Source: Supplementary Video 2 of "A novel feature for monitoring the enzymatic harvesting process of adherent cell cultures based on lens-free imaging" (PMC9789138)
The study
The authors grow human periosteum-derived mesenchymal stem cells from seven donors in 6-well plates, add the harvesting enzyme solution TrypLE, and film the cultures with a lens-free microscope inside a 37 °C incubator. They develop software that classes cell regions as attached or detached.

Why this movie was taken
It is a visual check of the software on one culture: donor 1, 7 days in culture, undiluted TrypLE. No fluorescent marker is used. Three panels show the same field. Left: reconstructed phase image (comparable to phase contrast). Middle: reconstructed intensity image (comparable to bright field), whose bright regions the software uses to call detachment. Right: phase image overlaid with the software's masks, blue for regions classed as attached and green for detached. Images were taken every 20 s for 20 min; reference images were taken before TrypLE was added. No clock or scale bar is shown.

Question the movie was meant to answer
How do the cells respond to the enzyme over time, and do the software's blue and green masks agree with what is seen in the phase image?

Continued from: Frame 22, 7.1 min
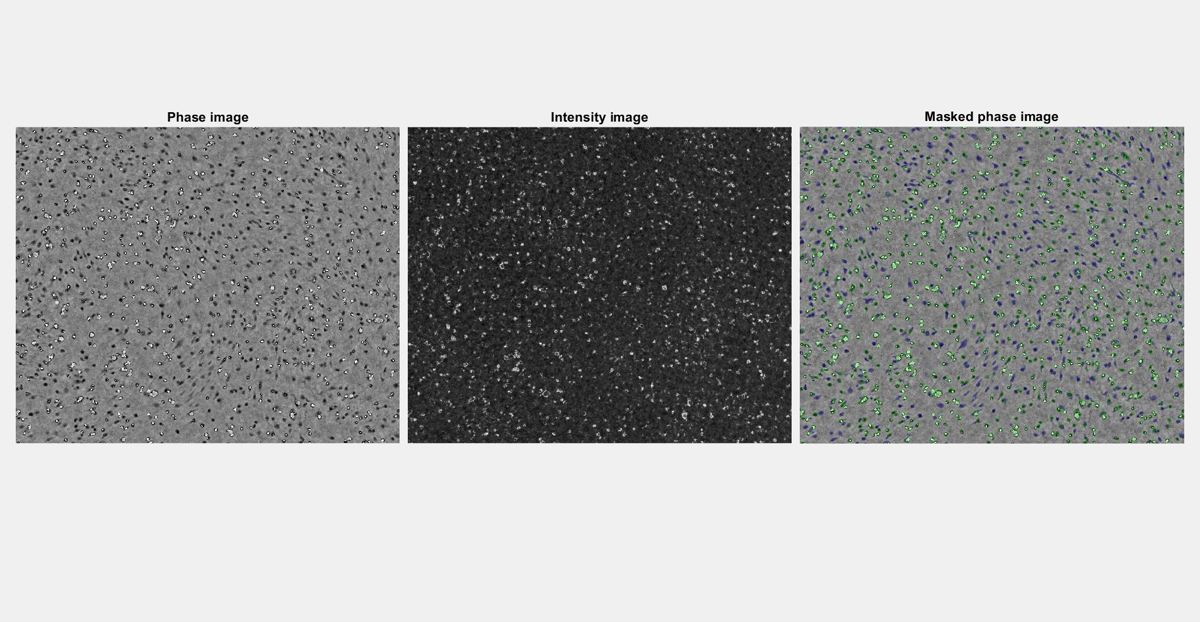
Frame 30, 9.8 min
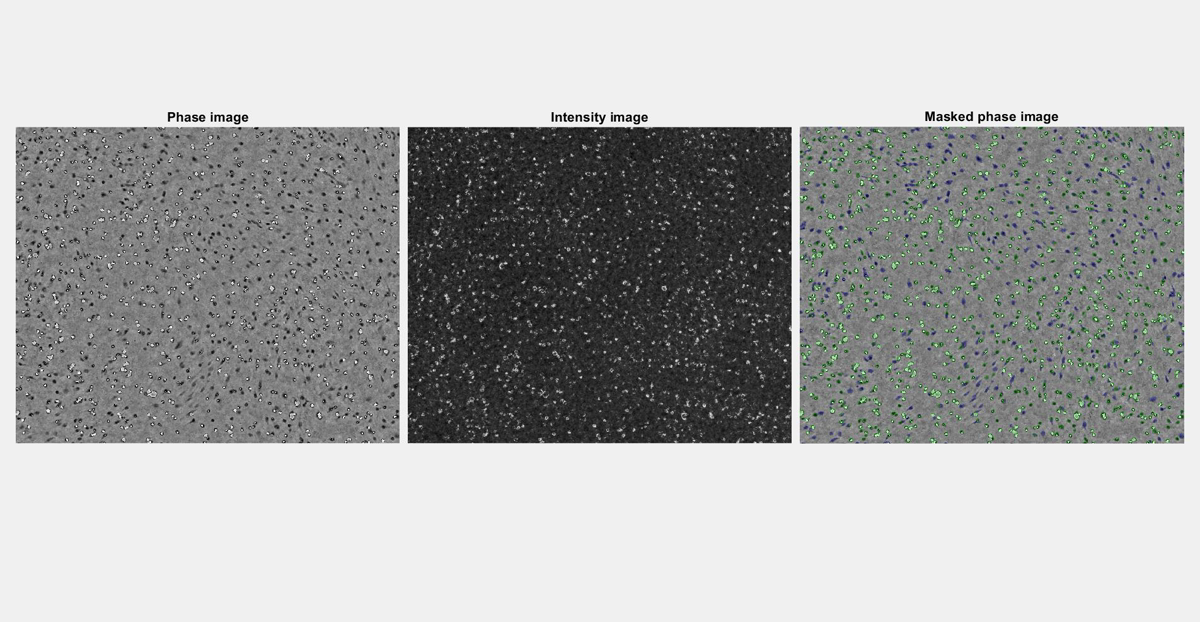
The resistant cells are now giving way, slowly and in scattered places rather than in a second burst. The attached area falls by about a third over these minutes, losing a little almost every frame, most strongly in and around the region that held many aligned spindles. Bright points in the intensity image become more numerous in step.

Most cells that change class do not visibly shorten. They were already compact and dark, and now gain a bright centre: the bright-centred share of all bodies rises from about a third to nearly half. The main event is thus a second step in cells that had already retracted, probably rounding up into taller, more spherical bodies as their last basal adhesions go. Lifting slightly off the plastic would look similar.

The earlier stall now looks like a slow phase rather than a stop, which argues against complete loss of protease activity. Probably digestion kept thinning the better-protected adhesions until, cell by cell, even reduced actomyosin tension could finish the job.

A minority of spindles marked attached still lies in stream remnants. Rounded cells mostly keep their spacing, with no visible dispersal.

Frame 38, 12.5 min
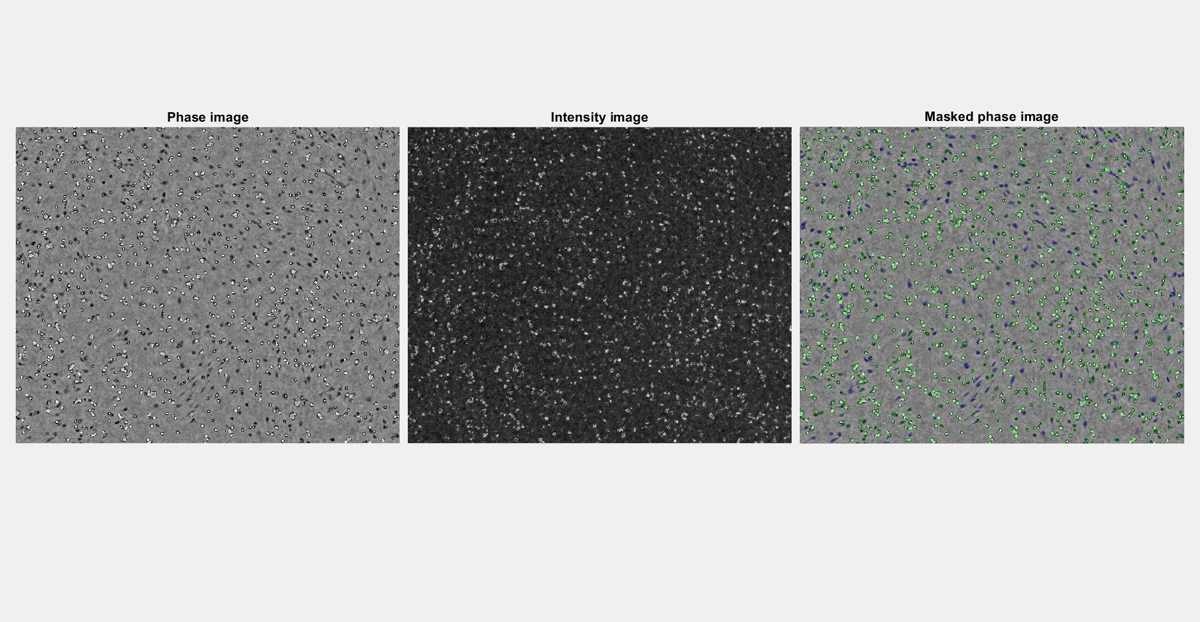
The slow conversion continues without a pause: over nearly three minutes the attached area falls by almost another third, the same proportion as in the previous interval, and bright-centred bodies rise from just under half to nearly three fifths of all cells. There is no burst, only a steady trickle of dark, compact cells gaining bright centres, so each remaining cell seems to have a roughly constant chance of giving way per minute.

That steadiness bears on the cause. Protease running down should make the proportional loss slow, which is not seen here. It fits continuing digestion of adhesions in cells that fail independently, each when its own last anchors go.

A minority of flat spindles marked attached persists, most clearly as an aligned group in the same stream remnant. Attached cells now neighbour one another more often than chance would give, so the survivors probably share something local, such as denser or less accessible matrix.

Recognisable clusters and rings stay in place, which argues against widespread drifting, and the detached mask still tracks rounding and brightening rather than release.

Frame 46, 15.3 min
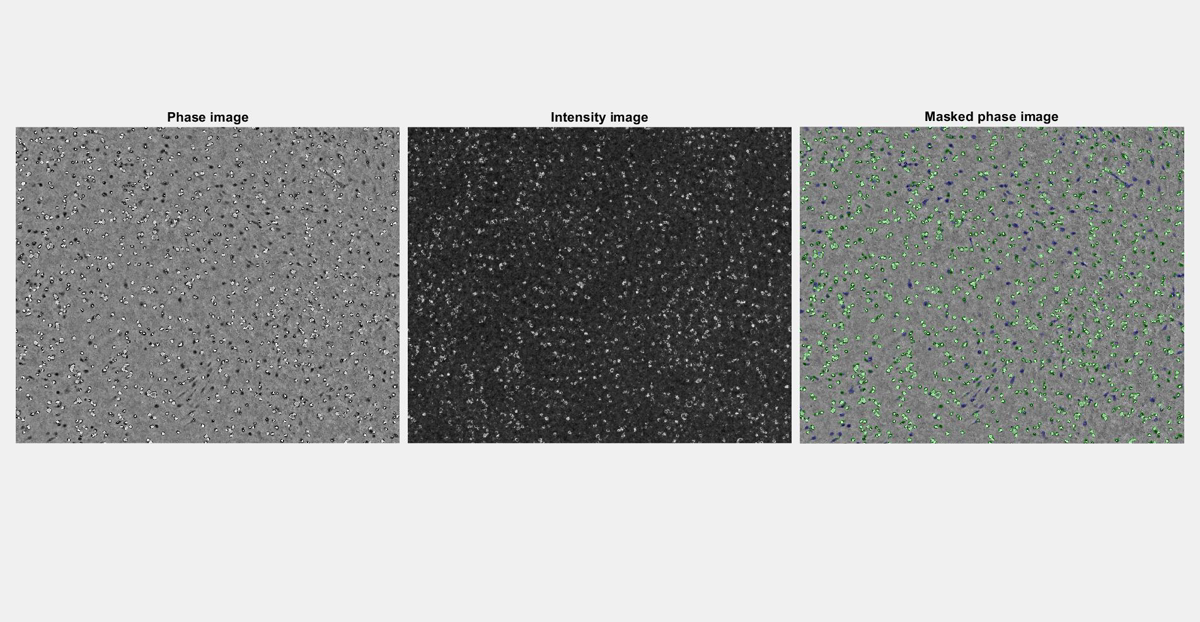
The culture keeps converting at the same proportional pace: the attached area falls by another 30% in nearly three minutes, well beyond frame-to-frame flicker, and about two thirds of all bodies now have a bright centre. In absolute terms few cells change, because few are left to convert.

The remaining attached cells are still grouped more than chance would give. The aligned spindles in the same stream remnant persist as flat, grey, drawn-out bodies. Elsewhere a long, thin structure with a broad end keeps the extended form it had before the enzyme acted. If it is a living, stretched cell, some adhesions there still bear tension; a passive strand of matrix or a cell remnant would also stay extended, so it is weak evidence on its own. Locally protected matrix remains the simplest guess for the grouped spindles.

The bright clusters remain in place and the unbroken decline gives no sign that the protease has run out. The detached mask still shows no dispersal; freeing the rounded cells may need agitation.

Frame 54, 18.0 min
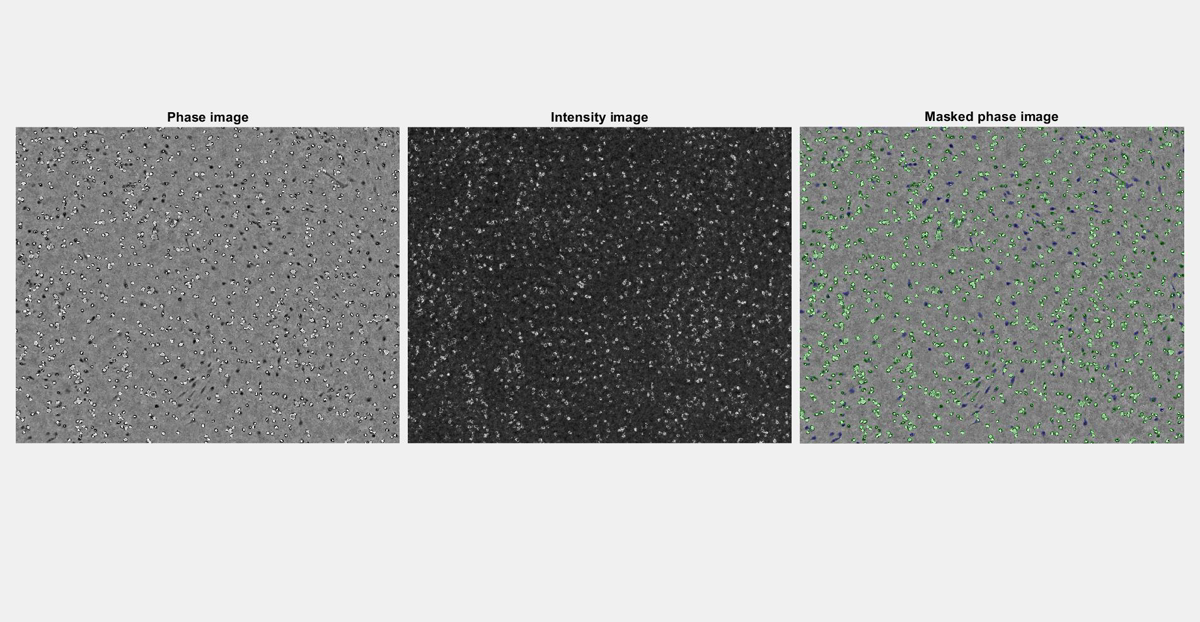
The culture is still converting, though the numbers are now small: from 15.3 to 18.0 minutes the attached area falls by about a further quarter, and bright-centred bodies rise from about two thirds to nearly three quarters. The proportional loss is slightly slower than before, so a modest fall in protease activity, or a hard core of better-anchored cells, becomes possible; the difference is too small to choose.

The rounded clusters and the aligned spindles stay in the same places. Within that spindle group, cells lose the attached mask and gain the detached one while their flat, drawn-out shape hardly changes. Some of the remaining decline is therefore a change of class without retraction, and not evidence that these cells let go. Their outlines suggest that they still hold the plastic, probably through matrix the protease reaches poorly or because too little tension is left to pull them in.

The long, thin structure is likewise still visible in phase, although the attached mask now covers it only in pieces. Rounded cells show no dispersal, so waiting in still liquid keeps changing their shape without visibly freeing them.

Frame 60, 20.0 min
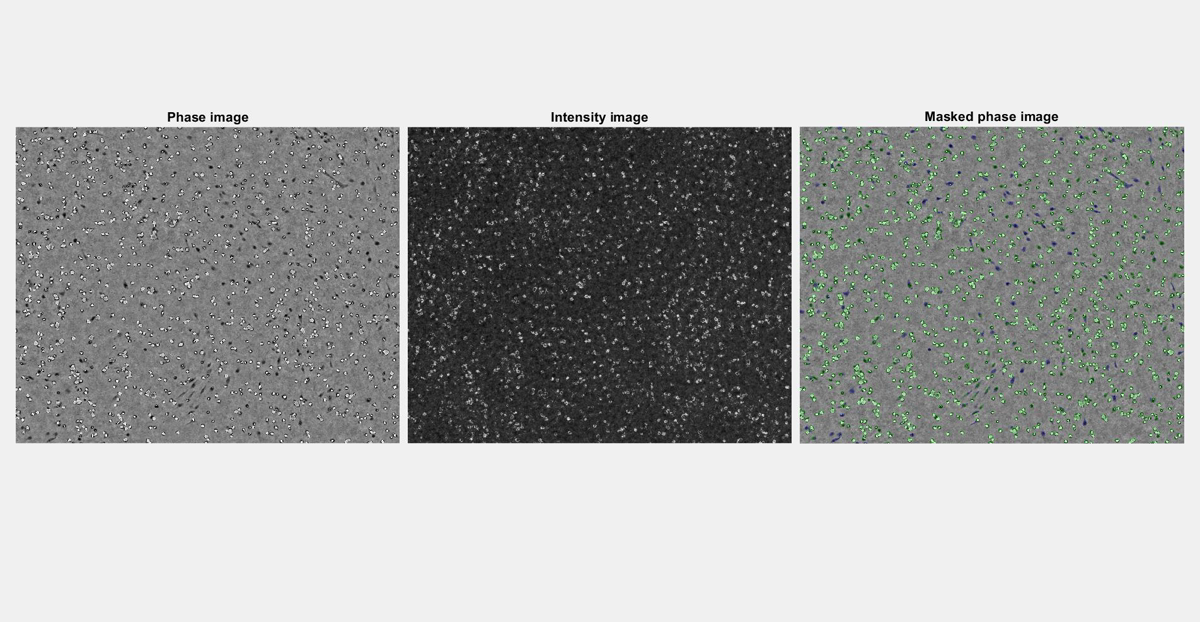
The slow conversion runs to the end: over the last two minutes the attached area falls by roughly another quarter, leaving about 5% of the masked area classed as attached, and about three quarters of all bodies have a bright centre. Twenty minutes of undiluted enzyme has rounded most cells but not all. The whole course, a burst within about two minutes, a brief stall, then a steady proportional loss, fits adhesions that vary in strength or accessibility from cell to cell. A protease that had failed early would not give this continued decline, though some loss of activity cannot be excluded.

The aligned spindles remain flat and elongated in phase, but the detached mask now covers most of them. Losing the attached mask need not mean losing adhesion, so late attached area undercounts these resistant cells.

The detached mask still agrees well with compact, bright cells. Rounded cells largely keep their places: those that can be followed over the last ten minutes have typically shifted by about a quarter of a cell diameter. Without flow or tapping, the movie shows loss of spread shape, but cannot show how many cells would actually lift off.

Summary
Mesenchymal stem cells stay flat because integrin-based adhesions to matrix resist their own actomyosin tension. TrypLE digests adhesion proteins and matrix, so that tension can pull each cell toward a sphere. At 0.0 min the cells form a near-confluent sheet of aligned spindles. By 0.7 min many bodies become compact, and by about 2.0 min rounding has spread cell by cell until roughly 70% of the masked area is classed as detached. This fast recoil probably reflects load passing to ever fewer anchors, perhaps helped by added contractility, since enzymatic rounding of HeLa cells needs ROCK (PMC10165398). From 2.4 to 4.7 min the culture stalls and slips back slightly. From about 5.4 min to the end the attached area falls steadily, halving about every 6 min, while compact dark bodies gain bright centres (about a quarter of bodies at 2.4 min, half near 10 min, three quarters at 20.0 min). This is probably a second, slower step toward tall spheres. A few flat, aligned spindles persist at 20.0 min. Rounded cells largely keep their places. The blank frames at 5.1 and 6.8 min are imaging failures, since the same population returned each time.

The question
The movie answers this partly. It clearly shows the response: a spread sheet (0.0 min), a rounding burst (0.7–2.0 min), a brief stall (2.4–4.7 min) and a slow conversion that never stops (5.4–20.0 min), ending at about 95% detached. The masks broadly agree with phase: bright, compact cells are called detached and flat spindles mostly attached. They follow brightness more than outline, though. Many dark, already shortened bodies carry the attached mask (2.4–7 min), cells near the threshold switch back without changing shape (2.4–4.7 min), and flat aligned spindles become classed as detached (15–20 min). Blank frames yield empty masks, so they must be excluded. The movie does not show whether "detached" cells are free, because nothing visibly floats away; the mask reports rounding and brightening.

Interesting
The slow phase loses a nearly constant proportion per minute, as if each remaining cell fails independently. That argues against protease running out early, and in the authors' diluted-enzyme movie the attached area also keeps falling up to 20 min. I am confident of the two rates, less sure of the cause. Tracking single cells while refreshing the enzyme at 5 min, or inhibiting myosin with blebbistatin, would separate digestion from contractility.

Surviving attached cells neighbour one another more than chance predicts between about 10 and 15 min, but not clearly before or after. They may share dense matrix or cell-cell contacts. Confidence is moderate. Fibronectin, collagen and cadherin staining of cultures fixed mid-treatment would test this.

Rounded cells followed over the last 10 min shifted only about a quarter of a diameter, somewhat less than a free sphere would probably diffuse. Tethers could explain this, but so could drag near the plastic, and easily followed cells are the stillest. In contrast, another donor's sheet (Supplementary Video 6) tears into aggregates within about a minute, so large displacements would be visible by this method. Confidence in tethering is low. Gentle controlled flow, with membrane-dye imaging at higher resolution, would test it.

